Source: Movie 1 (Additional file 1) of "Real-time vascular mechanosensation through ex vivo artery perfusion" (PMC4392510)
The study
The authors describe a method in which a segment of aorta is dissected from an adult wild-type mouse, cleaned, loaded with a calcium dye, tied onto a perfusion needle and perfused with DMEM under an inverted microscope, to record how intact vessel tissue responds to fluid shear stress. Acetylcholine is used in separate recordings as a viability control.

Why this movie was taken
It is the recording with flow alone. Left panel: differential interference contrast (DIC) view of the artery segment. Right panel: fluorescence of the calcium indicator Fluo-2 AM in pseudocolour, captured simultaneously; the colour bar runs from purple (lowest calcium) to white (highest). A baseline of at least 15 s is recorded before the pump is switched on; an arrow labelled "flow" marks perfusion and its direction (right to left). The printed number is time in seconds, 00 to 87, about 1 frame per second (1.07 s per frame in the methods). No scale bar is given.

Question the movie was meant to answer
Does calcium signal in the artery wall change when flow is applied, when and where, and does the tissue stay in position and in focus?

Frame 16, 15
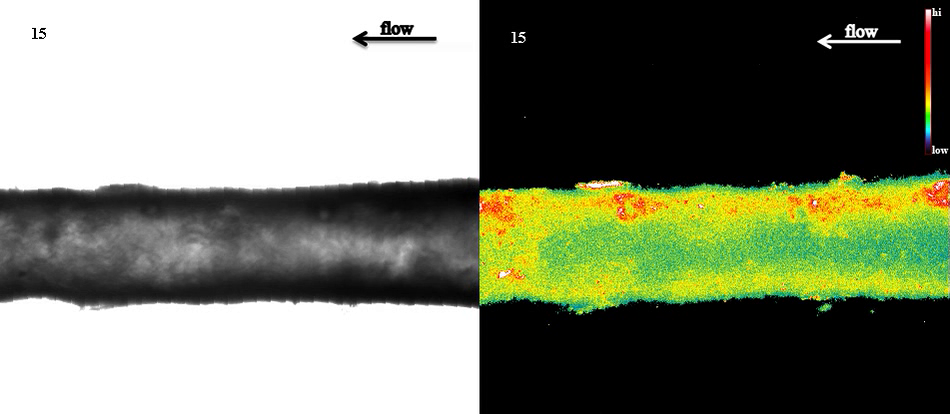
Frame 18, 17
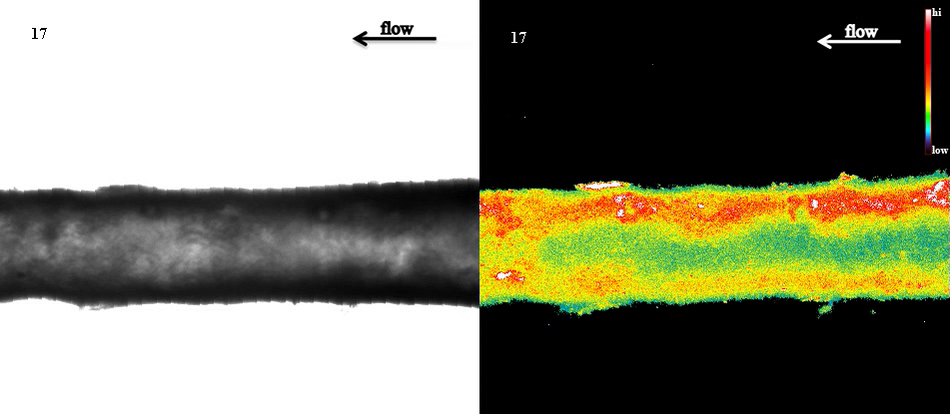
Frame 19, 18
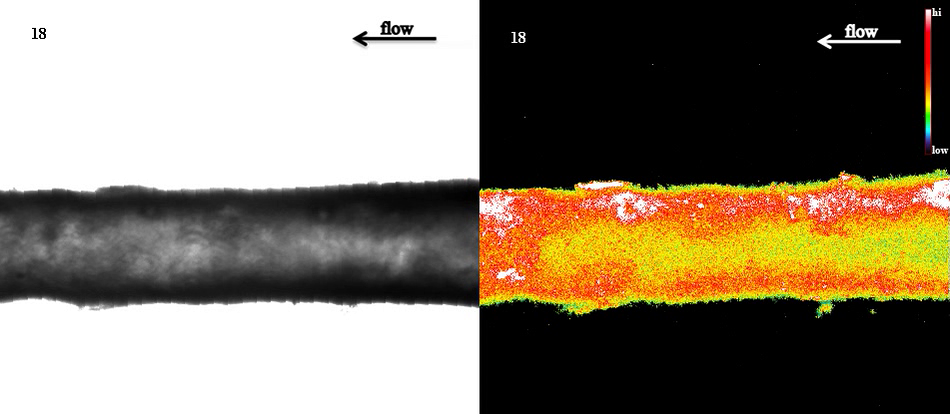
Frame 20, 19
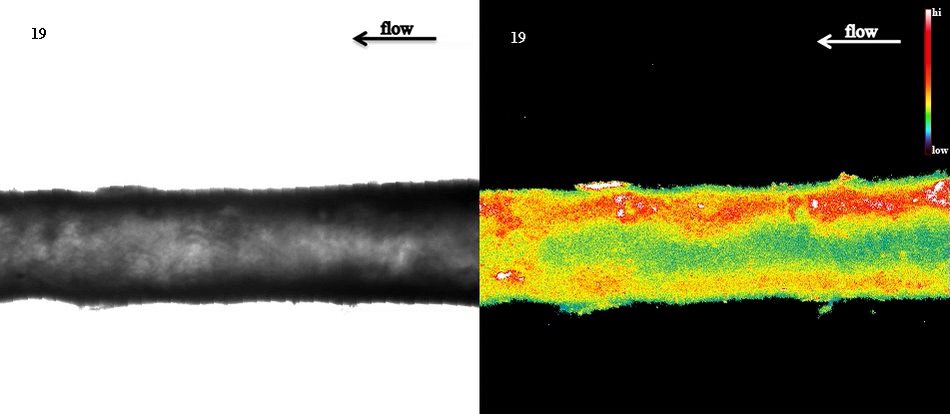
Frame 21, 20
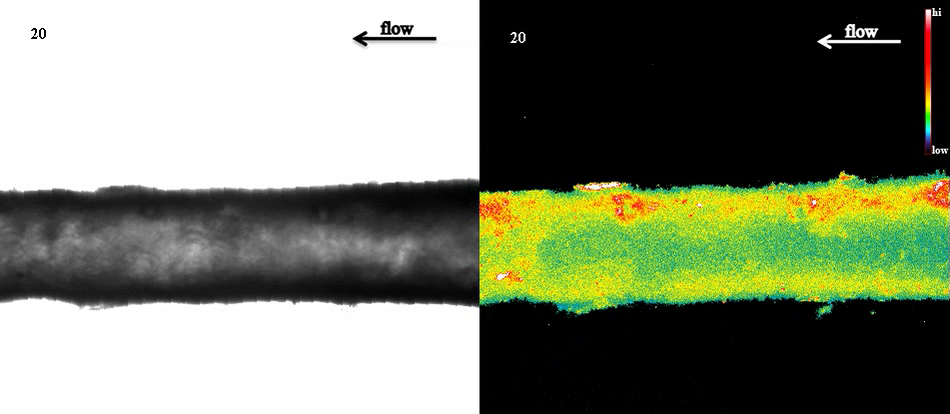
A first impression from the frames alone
The apparent rise, peak and fall are built from only two independent pictures. The 18 s picture carries the grain of the 16 s picture under one brightness conversion, and the 19 s picture repeats the 17 s grain. Living tissue and detector noise would not repeat pixel for pixel. The wall-wide peak and the decay at 19 s are therefore not independent measurements, and this happens exactly where the biological answer lies. Export, autoscaling or frame-assembly effects are possible; the cause cannot be inferred from the movie.

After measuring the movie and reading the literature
Artery calcium peak reuses neighbouring movie pictures
In the movie said to show an artery lighting up when flow starts, the brightest picture has the same random speckle as the quiet picture two frames earlier, and the "recovery" picture is a copy of the "rise" picture, so this file cannot show how the calcium signal rose, peaked and fell.

When flow starts over an artery, the wall should brighten as calcium rises, then dim. This movie appears to show that: quiet at 16 s, brighter at 17 s, almost wholly red and white at 18 s, dimmer at 19 s, quiet at 20 s. Only three pictures carry the response, so it matters whether they are separate measurements.

They are not. Each fluorescence picture carries speckle that should be new in every exposure. I compared speckle, after removing fixed pattern, in all 3,828 pairs of frames. Two pairs stand out: 17 s with 19 s at 0.99, and 16 s with 18 s at 0.66 (0.79 where colour is less saturated). The other 3,826 stay at or below 0.25. The 19 s picture is a straight copy of the 17 s picture, or the reverse. The 18 s peak and the 16 s picture are one picture at two brightnesses. A single brightness conversion relates them better than it does any baseline frame tried, but the fit is imperfect in one half of the tissue, and a first, cruder colour conversion missed the pair.

The acetylcholine movie has 18 such pairs of 3,828: its 17 s and 19 s pictures match (0.80) at different brightness, and 17 consecutive pictures (36-52 s) return at 67-83 s (0.96-0.98). The simultaneous transmitted-light pictures do not return with them; at the two-frame lag this control is weak, at 31 frames it is clear.

Compression is a poor explanation: it would not skip a different intermediate picture, re-brighten a copy, or reach back 31 frames. Autoscaling alone cannot repeat noise. Assembly or export is the likeliest cause, but this is inference; raw stacks are needed and unavailable. Intent, cause and which picture is original remain untested. The 17 s picture has no detected source in the file, so one genuine response picture may exist.

The paper mentions no reuse, and Figures 1-4 cannot reveal it. Its averaged graph shows a slow fall over about ten seconds, whereas the movie is at baseline colour by 20 s: a mismatch, not a refutation. The nearest known work is a survey of duplicated still images. Flow-evoked endothelial calcium is independently documented in mouse carotid.

The observation is confirmed and its cautious interpretation supported, for these two files only. This is an artefact, not new biology.

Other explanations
1. Fixed tissue texture or sensor pattern. Against: fixed pattern subtracted; 3,826 flow and 3,810 ACh control pairs stay at or below 0.245 and 0.051. <0.01.

2. Video compression copying pictures. Against: frame 19 lies between 18 and 20 and shares only about 0.14 grain with each; 17/19 differ greatly in brightness; the ACh block repeats at lag 31 while other frames keep fresh grain. For: compression (or frame holding) probably explains mildly raised grain correlation in frames 21-30 and the near-identical adjacent DIC pairs (flow 77/78, 79/80; ACh 83/84, 85/86, 87/88; r 0.91-0.94). As cause of the finding: 0.03.

3. Camera or acquisition buffer returning old fluorescence frames. For: DIC does not repeat with it. Against: a returned buffer would not change brightness, and 17 frames return in order. 0.08.

4. Display autoscaling alone. It can change brightness but cannot repeat noise; it may be the conversion step on a reused picture. Alone <0.01.

5. Real calcium rise with matching grain by chance. Against: control pairs above. <0.01.

6. Frame averaging or interpolation. Against: frame 18, between 17 and 19, shares only about 0.09-0.14 with them. <0.01.

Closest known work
- PMC4941872 (opened, passages), nearest known: survey of inappropriate image duplication in biomedical papers. Same: one picture standing for different conditions. Differs: still figures judged by eye, not time points of a calcium movie. It says simple duplications most likely reflect honest error. Left as new: only this instance, 2 pairs in one movie and 18 in the other.
- PMC4392510 (opened): source paper; does not report it. A search for a correction found none.
- PMC13558592 (not opened, abstract): frame-duplication detection in video; same kind of problem, not scientific movies.
- PMC4019930 (opened, passages): review of cilia flow sensing with flow-evoked calcium in ex vivo arteries; biology only.
- PMC11727411 (opened, passages): flow in mouse carotid raises the number and frequency of local endothelial calcium events, measured 5 min after onset. Independent support that flow acts on endothelial calcium; different timing and form.

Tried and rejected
- First colour-bar inversion with a small mask (2,940 px, poor colour match) found 18/20 but not 17/19 (r 0.08). Replaced by a hue-based score on a wider mask.
- Local source for frame 18: no baseline frame won consistently across blocks. Sources not in this file remain possible.
- Noise-gain test of digital versus photon brightening: grain SD 5.7 (frame 17), 7.6 (frame 19); inconclusive because the colour conversion is nonlinear.
- Half-to-half test of a single conversion: frame 17 beats all four baseline frames tried in both folds, but one fold reaches only R2 0.24, so an exact global conversion is not proved. ACh 18 to 20 is stronger (0.93, 0.73).
- DIC as positive control: the same type of measure does detect near-identical DIC frames (0.91-0.94), but neighbouring DIC frames are strongly correlated anyway (lag-1 median 0.55-0.65), so it is weak at lag 2 and clear at lag 31.
- Direction of copying: not decidable.

